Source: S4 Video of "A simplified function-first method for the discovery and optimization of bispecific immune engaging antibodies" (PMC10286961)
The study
The authors build a modular plasmid for making bispecific T-cell engagers (BiTEs), secreted proteins with one arm meant to bind an antigen on tumour cells and the other to bind CD3 on T cells. Either arm can be swapped, and unpurified supernatant from transfected HEK293T cells is tested on co-cultures.

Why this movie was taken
It is one of a set comparing BiTEs with different arms on different target cells. Here 10,000 polyclonally expanded primary human T cells (unlabelled) were plated with 2,000 U87vIII human glioblastoma cells (EGFRvIII-positive, CD19-negative; stable nuclear red fluorescent protein), plus raw supernatant containing F269-1E2, which pairs an EGFRvIII-specific arm with a new mouse-derived CD3-specific arm, 1E2. Single panel: phase contrast (grey) overlaid with red fluorescence, Incucyte, one image per hour; the printed clock runs from 0 to 2 d 18 h. Field 0.94 x 0.64 mm; scale bar 400 µm.

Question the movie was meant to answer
With this BiTE present, how do the red-labelled target cells and the unlabelled T cells behave over time, and does the number of target cells change?

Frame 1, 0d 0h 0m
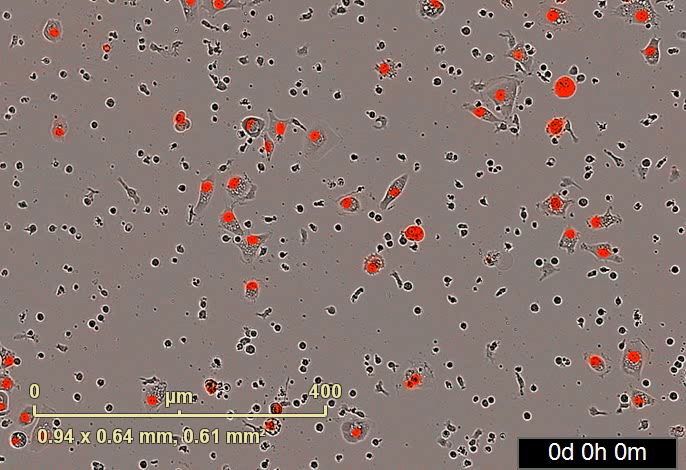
Two human cell types share this dish, and the BiTE is meant to force them into contact. U87vIII glioblastoma cells carry EGFRvIII and a nuclear red fluorescent protein, so each intact nucleus marks one target. The expanded T cells, plated at five per target, are the small, unlabelled, phase-dark cells. Their own receptors need not recognise the tumour: one arm of F269-1E2 should hold EGFRvIII while 1E2 engages CD3. In other BiTE systems, clustering CD3 at such a contact triggers signalling, release of perforin and granzymes, cytokine secretion and T-cell division. The test is whether the new 1E2 arm can do this from raw supernatant.

At time zero the culture looks largely unengaged. Roughly forty targets are visible, most attached and spread or spindle-shaped with compact nuclei. T cells lie mostly singly or in small groups across the open substrate; some are elongated, as crawling T cells are, and a few touch targets, which at this density could be chance. Not every target is healthy: one is shrunken and granular beside a pale membrane bleb, probably dying already. In two rounded targets the red protein fills the whole cell, perhaps because the nuclear envelope has opened for mitosis, though rounding from stress or damage is possible. These cells set the baseline for later losses.

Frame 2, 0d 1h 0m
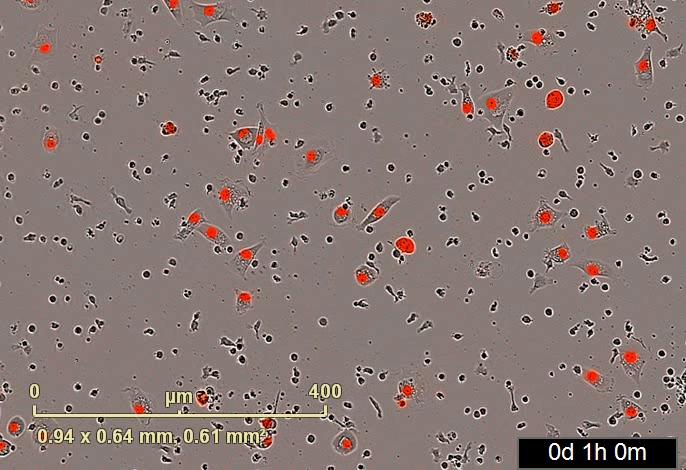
The T cells have begun to touch and probe targets, but clear BiTE-driven killing is not yet evident. T cells still border several glioblastoma cells: elongated or branched ones gather at one tip of a large flat target, and a stretched T cell stays against a target that has changed from ragged to round. Such persistence fits tethering through EGFRvIII and CD3, though most T cells remain scattered and chance contact is still possible.

One previously spread target near T cells has drawn into a compact, granular body with patchy red protein. An early lytic hit would do this, as would plating stress. The shrunken cell with the membrane bleb has lost nearly all its red signal, supporting death and protein leakage; it looked doomed at the start, so it says little about the BiTE.

Both rounded, wholly red targets remain undivided, leaving mitosis and damage unresolved. Most other targets stay spread, and their number is roughly unchanged.

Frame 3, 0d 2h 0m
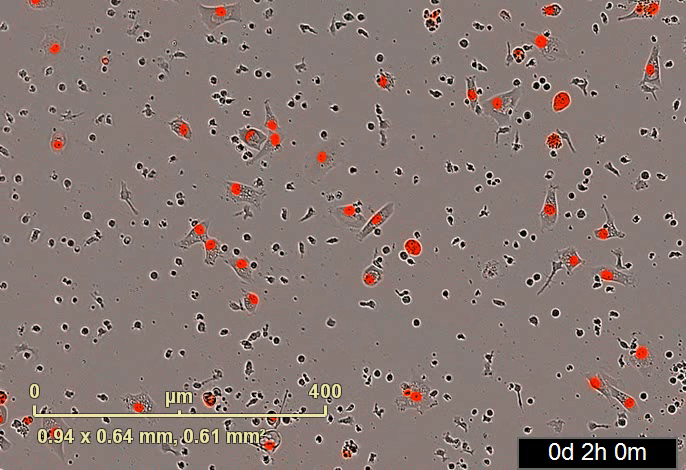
The T cells are holding some contacts, and the first target deaths that fit BiTE-directed killing may be starting, while most glioblastoma cells are still settling and spreading. The target that had rounded beside a stretched T cell is now granular and knobbly with patchy red protein, and the T cell is still against it. A lytic hit followed by apoptotic blebbing would do this, though the cell was already abnormal. Near the lower edge, a rounded target contacted by T cells appears to have collapsed into a small granular cluster with only specks of red, again suggesting death.

Other targets show that rounding or raggedness is not always fatal. One rounded cell has flattened out with T cells still on it, and several ragged ones have extended into spindles with compact nuclei, so early attachment explains part of their shape.

The two wholly red round cells remain undivided after two hours, making ordinary mitosis less likely. Target number has barely changed, and T cells remain mostly dispersed.

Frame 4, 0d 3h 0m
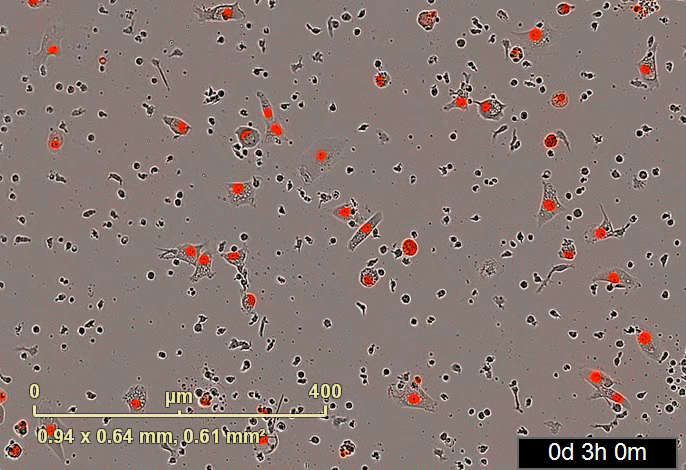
Killing now looks under way: several glioblastoma cells have collapsed within the hour, mostly where T cells touch them. At the upper right edge, a spread target has broken into scattered red granules, as in late apoptosis. A broad flat target has pulled in to a rounded, vacuolated body, and a branched one has shrunk to a small compact body. The rounded target in mid-field with T cells attached has become coarsely granular with patchy red. Perforin and granzyme delivery at BiTE-bridged contacts would probably act this fast, but without a no-BiTE control here, poor attachment or stress could account for some of it.

One of the two wholly red round cells has shrunk, dimmed and turned granular without dividing, so it was probably dying rather than in mitosis. The knobbly target held by a stretched T cell is now compact and round.

Many targets remain spread, even with T cells on them, and one large cell has flattened further. Contact alone does not mean immediate death, and most T cells are still scattered rather than clustered.

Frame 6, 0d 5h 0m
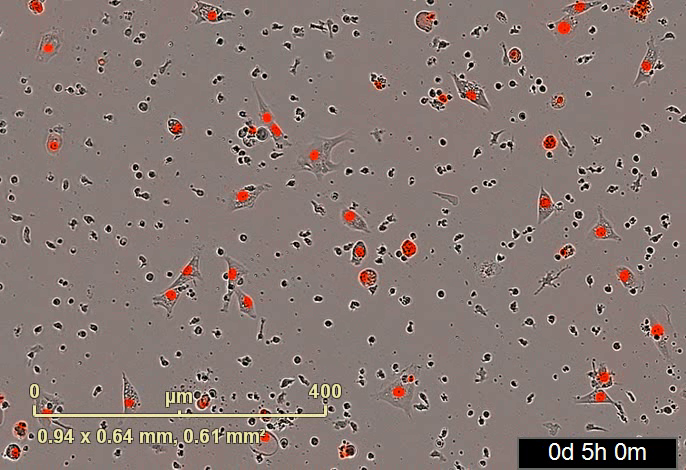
Killing is continuing one target at a time, and the clearest death so far follows T-cell contact. A broad glioblastoma cell with T cells along its edge was still spread at 4 h; by 5 h it has broken into large pale blebs around a small red remnant. Granzyme-driven apoptosis would dismantle a cell this abruptly, and the intact neighbour touching it argues against a general toxic effect. Of two close targets, one blebbed by 4 h and is now red fragments among T cells, while the other is a spread spindle. Two more spindles have shortened into compact, granular bodies, one with T cells beside it; these are probably early casualties.

Rounding is still not a death sentence: a rounded target lower in the field has respread, and other targets have elongated or widened despite nearby T cells. Intact targets are starting to decline slightly. T cells remain mostly dispersed, without the large clusters that often accompany strong activation and proliferation.

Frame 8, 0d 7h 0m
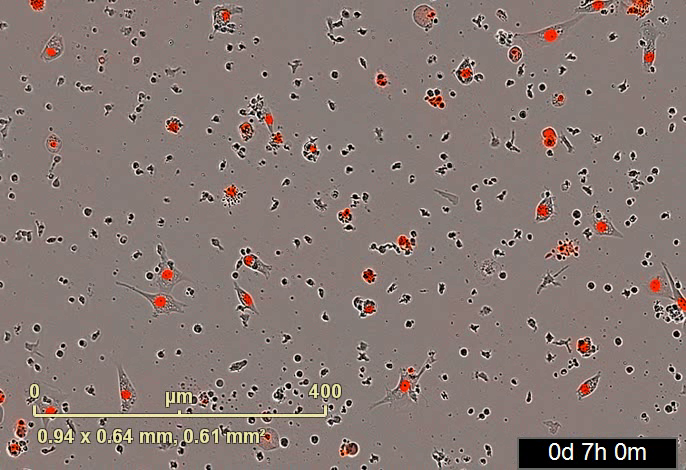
Killing has accelerated: roughly a quarter of the targets still spread at 5 h have collapsed by 7 h. The large flat cell near mid-field shrank to a granular cluster within one hour, while its neighbour rounded by 6 h and had broken into blebs around a red core by 7 h. Near the lower right, a target edged by T cells stayed spread through 6 h, then rounded and blebbed, while the spindle below it survived. Contact followed by sudden dismantling fits granzyme-triggered caspase activation, and the staggered timing suggests individual hits. In the study's companion well with CD19-1E2, which has the same CD3 arm but no antigen to bind on these targets, nearly all U87vIII cells are still spread at 7 h, so the killing here probably depends on the EGFRvIII arm.

Dead targets keep red protein in their fragments, so red signal will lag behind loss of living cells. The round target beside a stretched T cell is now two-lobed; its knobbly history favours blebbing over division.

A pair left of centre remains well spread and has extended processes. T cells are still mostly dispersed, so killing has begun without obvious expansion.

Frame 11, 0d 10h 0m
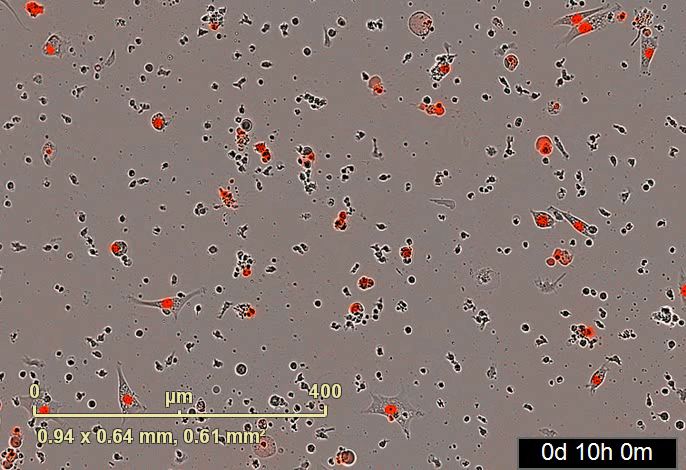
Killing continues target by target: about a third of the glioblastoma cells still spread at 7 h have collapsed or left the field by 10 h. Of the two neighbouring spindles below mid-field, the lower shrank to granules by 8 h, while the upper stayed spread until then, contracted by 9 h and fragmented by 10 h. In the previously well-spread left-hand pair, the upper cell rounded by 9 h with a small cell or bleb against it, while its partner remains extended. Such staggered, hour-scale collapse still fits individual lytic hits followed by apoptosis.

Earlier casualties now balloon or show smeared, weaker red, probably as membranes fail and protein leaks (secondary necrosis). The two-lobed target became one swollen body without yielding daughters, supporting blebbing over division.

T-cell contact remains insufficient for a quick kill: two right-hand targets stay spread after several T cells gathered on one. At the right edge, a target migrates partly out of view, so not every loss is death. T cells show no obvious expansion yet.

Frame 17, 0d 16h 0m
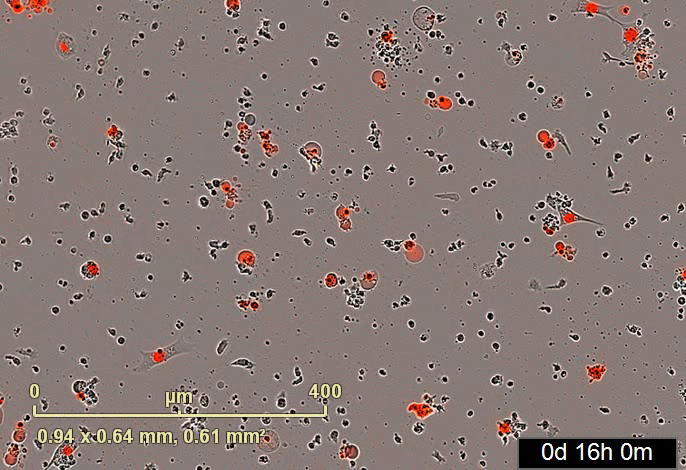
The T cells are probably still removing targets one at a time: about half of the glioblastoma cells spread at 10 h have collapsed or left view by 16 h, and I see no clear target division to replace them. The large star-shaped target below mid-field stayed spread until 12 h, contracted by 13 h and was fragments among dark bodies by 14 h. In the right-hand pair, one cell rounded at 11 h, its red protein filled the whole cell at 12–13 h, and it blebbed apart at 14 h without dividing. Its nuclear envelope had therefore opened, through an attempted mitosis or through damage: in melanoma cells, perforin-dependent T-cell hits make nuclear protein leak out, often reversibly, and repeated hits add up to death (PMC8410835). Its partner respread beside it, and by 16 h has a dark cluster against one side, part T cells and part blebs.

Earlier corpses have swollen into pale, weakly red balloons, supporting secondary necrosis, so red area overstates survival. One left-hand target still crawls and respreads, showing that the medium is not uniformly lethal. T cells group around dying targets, but obvious expansion is still absent.

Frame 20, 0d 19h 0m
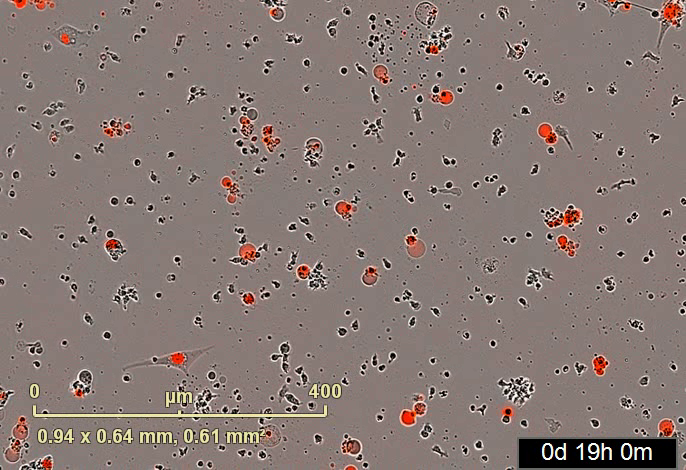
The T cells have removed most of the remaining targets and now also gather into compact groups, an early hint of activation. The right-hand partner, still a spindle at 16 h with dark cells and blebs at its side, collapsed into red granules within them by 17 h, the same abrupt dismantling seen before. The lower-left edge target has also become a small granular body. Only about three or four spread targets remain: the left-hand crawler, now a long spindle; an upper-left cell that has widened; and one or two at the upper right edge, where a target keeps its processes although fragments of its dead neighbour cover its body.

Beside a corpse at lower right, T cells have built up from a few into a tight rosette, and a mid-field group leaves and rejoins a corpse. Integrin-mediated clustering of activated T cells probably explains this; division could contribute, but T-cell numbers have not clearly risen.

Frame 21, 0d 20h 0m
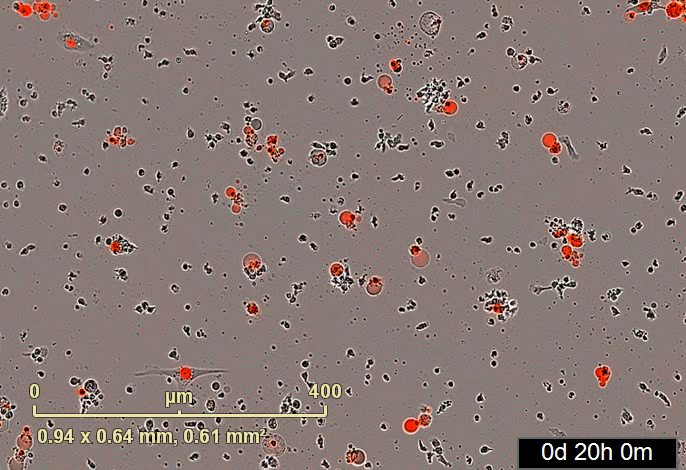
The T cells have probably claimed one of the last spread glioblastoma cells. Of the two targets at the upper right edge, the one that still had a long process at 19 h, its body already granular, has pulled that process in and is now a rounded red body; the same apoptotic contraction seen before would explain this, although T-cell contact is hard to judge at the field edge. Its neighbour, partly cut off by the edge, still tapers and is joined to it by a thin thread, so it may be alive. That leaves two clearly spread targets in full view. The left-hand spindle stays stretched around a compact nucleus, whereas the upper-left cell has narrowed and looks more granular, which could be early injury or ordinary movement.

T-cell clusters are mobile. The upper rosette now lies against a neighbouring corpse, and the lower-right rosette seems to have moved roughly 130 µm with a red fragment in its centre, though reassembly around another fragment is possible. Residual BiTE-bound EGFRvIII on corpses may hold these T cells, with integrins holding them together. Regrouping explains the clusters without division, since T-cell numbers have not clearly risen.

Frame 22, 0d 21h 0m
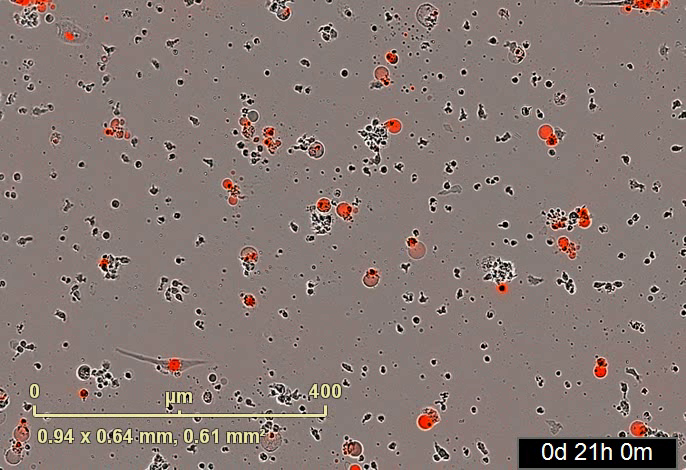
The T-cell clusters are now hauling dead targets around. The upper rosette travelled roughly 80–100 µm in the hour with its swollen red corpse still against it, while unattached corpses nearby kept their relative positions. The mid-field group likewise carried its corpse toward another. Crawling T cells probably pull together, gripping the corpse through residual BiTE-bridged EGFRvIII or general adhesion; these dead cells have lost their hold on the substrate. In the lower-right rosette, the T cells shifted so that the red fragment lies at their edge instead of their centre, and they now abut a granular ghost. This supports regrouping as the source of the clusters, since T-cell numbers have not clearly risen.

A long process extends from among the red bodies at the upper right edge, probably from the second target there, so at least one cell in that group is still attached. The left-hand spindle has become lopsided and still crawls; the granular upper-left cell remains spread, so its change is not yet lethal.

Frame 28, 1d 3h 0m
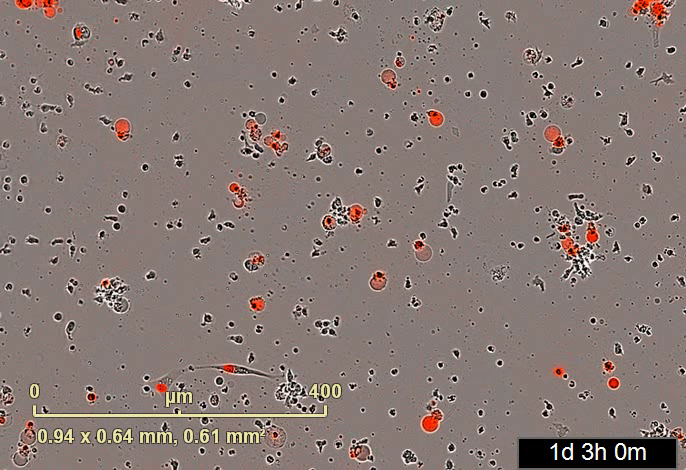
A glioblastoma cell has escaped killing long enough to divide, the first clear target division here. The left-hand spindle shortened by 1d 0h, rounded by 1d 1h with red protein throughout, as expected once the nuclear envelope opens, and by 1d 2h was two spindles with separate nuclei. By 1d 3h the daughters have moved apart; one is long and thin with a T-cell cluster at its tip, the other smaller and fan-shaped. Its survival could reflect low EGFRvIII, resistance, or simply no effective T-cell encounter.

Killing probably continues alongside, but not in one step: the upper-left cell, granular but spread until about 23h, drew in at 1d 0h, flattened out again at 1d 1–2h and by 1d 3h is a rounded, blebbed body, probably dying. That brief recovery would fit a sublethal hit followed by a lethal one. The upper right edge target remains ambiguous among red bodies, with one process showing.

T-cell clusters exchange partners. The lower-right rosette carried its red fragment downward, dropped it by 23h, then apparently joined the cluster around the right-hand corpses. The upper rosette also left its corpse, so this grip is reversible. T-cell numbers still show no obvious rise.

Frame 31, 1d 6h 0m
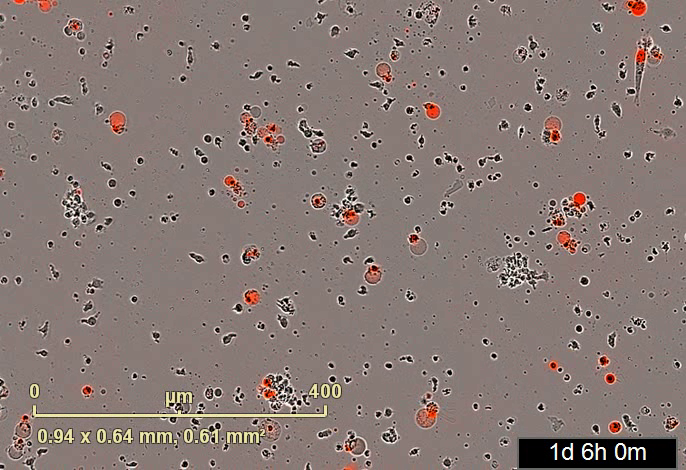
The T cells have apparently removed both daughters of the dividing glioblastoma cell, so its escape was brief. Both were still attached and spread at 1d 5h, when one T-cell cluster lay beside the smaller daughter and another lay at the tip of the stretched one. By 1d 6h neither spread cell remains, and the cluster near that tip holds two granular red bodies. The final collapse took less than an hour, yet the stretched daughter had already met a cluster at its tip by 1d 3h, so contact and death can lie hours apart. The outcome argues against inherited resistance, though the smaller daughter's fate is less certain.

The ambiguous upper right target is alive: a spindle with a compact nucleus has crawled out from among the corpses, beside a granular body. It is now the only clearly spread target.

T cells at the right-hand corpses left by 1d 5h and regrouped beside a pale ghost, leaving the red corpses behind, so clusters may act as roaming groups. A lower corpse has dimmed since 1d 3h, consistent with protein leaking through failed membranes. T-cell numbers have not clearly risen.

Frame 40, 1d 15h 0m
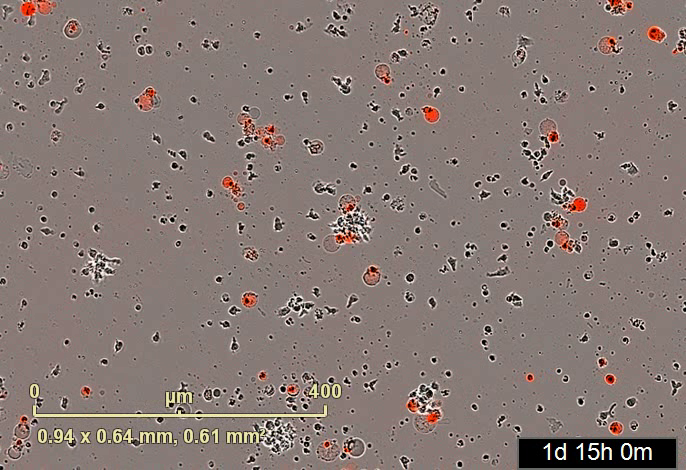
The T cells have apparently eliminated the last clearly spread glioblastoma cell in view. The upper right spindle had drawn up into a compact red body trailing a thin process by 1d 8h, and by 1d 12h only rounded or granular red bodies remained there. Granzyme-driven apoptosis would explain this, although the crowd at the edge obscures the final step and one smooth red body could still be a live rounded cell. About two dozen red bodies persist, so they now report slowly clearing corpses, not survivors.

With few or no living targets, T-cell clusters keep roaming and sampling corpses. The large right-hand cluster crossed about 200 µm and probably merged with the mid-field one by 1d 14h, apparently dragging along a pale corpse that had stayed put until 1d 12h. The lower cluster shed its red fragments, while another formed on the lower-right corpse within the last hour. Such merging explains larger clusters without division; T-cell numbers still show no clear rise.

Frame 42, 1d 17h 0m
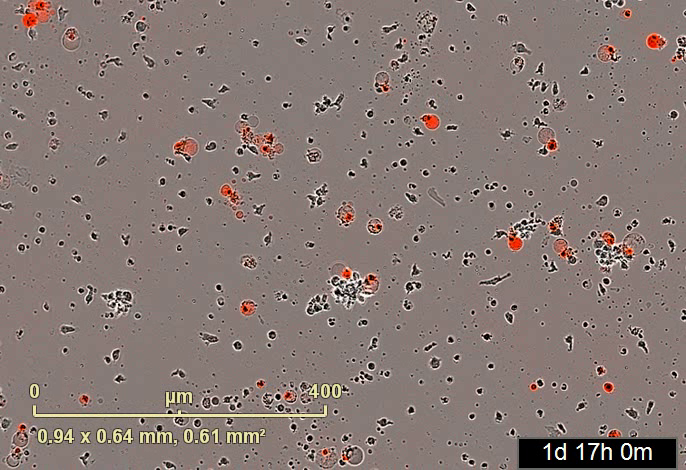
With no spread glioblastoma cell visible, the T-cell clusters now mainly transport and exchange corpses. The cluster that had just formed on the lower-right corpse vanished by 1d 16h, along with its two red bodies and pale balloon. A similar group appeared about 300 µm away beside the right-hand corpses, so the T cells probably carried their cargo there at roughly 5 µm/min. Neighbouring free corpses barely moved, which argues against general fluid flow. Another cluster shifted its bright corpse about 80 µm in each hour.

The mid-field cluster kept its pale ghost but left one corpse, attached to the next and came to abut the smaller cluster below. This again shows selective but reversible grip, perhaps through BiTE still bound to EGFRvIII, with integrins holding the T cells together.

Red bodies also crossed the upper edge with no sign of fresh killing, so changes in their count partly reflect transport. T-cell numbers show no clear rise.

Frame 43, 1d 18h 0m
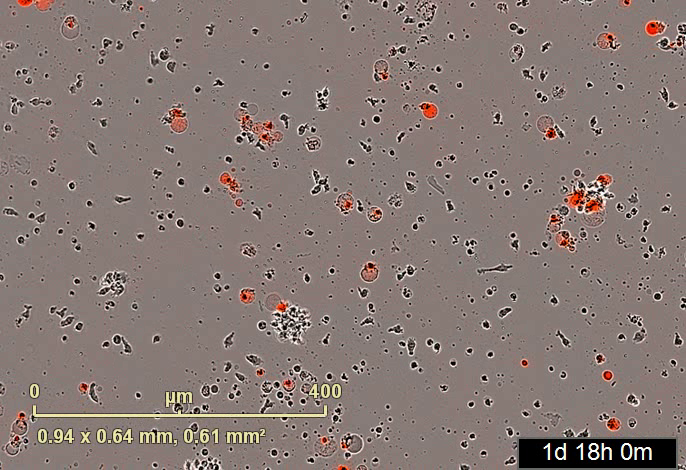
The T-cell clusters are merging and pooling their dead targets, with no spread glioblastoma cell left to kill. The two right-hand clusters, about 120 µm apart at 17h, converged within the hour into one mass that still holds the bright corpse, red fragments and pale balloon they had carried. Two corpses between them stayed nearly in place, so the clusters probably pulled their cargo by active crawling rather than being swept together by flow.

The mid-field cluster moved roughly 100 µm, kept its pale ghost and red remnant but dropped the corpse it had gripped an hour earlier. The smaller cluster beside it is no longer separate, so it was probably absorbed. Selective grip could reflect how much EGFRvIII-bound BiTE remains on each corpse, though chance adhesion is possible.

Merging enlarges clusters without division, and T-cell numbers show no clear rise. The whole field has also shifted slightly, so some red bodies leaving at the upper edge are not transport.

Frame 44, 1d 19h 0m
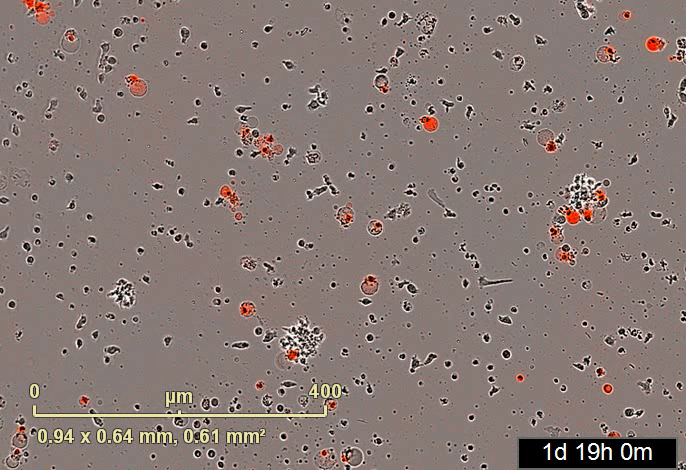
With no spread glioblastoma cell in view, the T-cell clusters keep rearranging around corpses rather than killing. The mid-field cluster barely travelled, yet its red remnant passed from the upper to the lower edge. T cells probably crawled past and over their cargo, or the whole cluster turned, so the grip looks flexible. In the merged right-hand mass, T cells that were mixed among red fragments are now bundled on one side, with the bright corpse and pale balloon on the other. Stronger integrin adhesion between T cells than to corpses could sort them this way.

Transport may not need a large cluster: an upper-left corpse and its attached granular fragment moved roughly 85 µm together, while neighbouring corpses kept their relative positions. A few T cells at its edge could have pulled it, though they are hard to distinguish from debris.

Most other corpses shifted together, which is field movement. They remain red, consistent with slow clearance, and T-cell numbers show no clear rise.

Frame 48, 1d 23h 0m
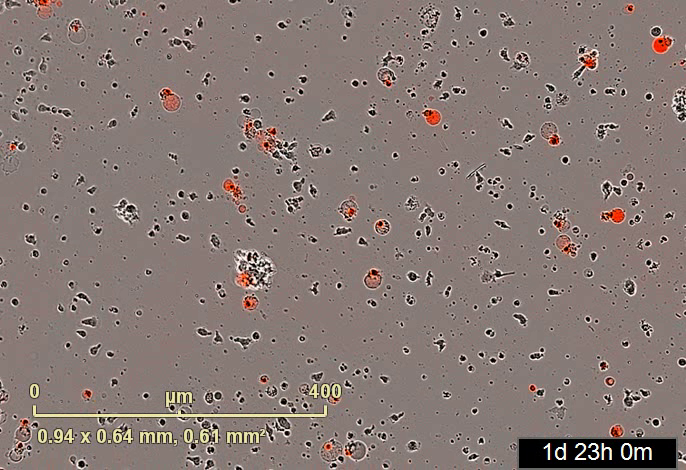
With no spread glioblastoma cell left in view, the T-cell clusters have become roaming, loosely held groups that drop their cargo as readily as they collect it. The right-hand mass came apart within one hour: by 20h its T cells and pale balloon had left, while the bright corpse and an attached fragment lay about 60 µm away and then stayed put through 23h. The T cells had already sorted to one side, so their adhesion to each other probably outlasted their grip on the dead cells. Where they went is unclear, though clusters appear at the lower and right edges.

The mid-field cluster crossed roughly 150 µm by 20h, then slowed while its red remnant switched sides again. A left-hand cluster moved about 100 µm without any visible red cargo, so corpse-bound BiTE is not needed to hold a group together.

At upper right, T cells gathered on a swollen corpse by 22h and by 23h had packed around it, so that only compact red fragments show among them; its balloon may be hidden behind the T cells or broken. T-cell numbers show no clear rise.

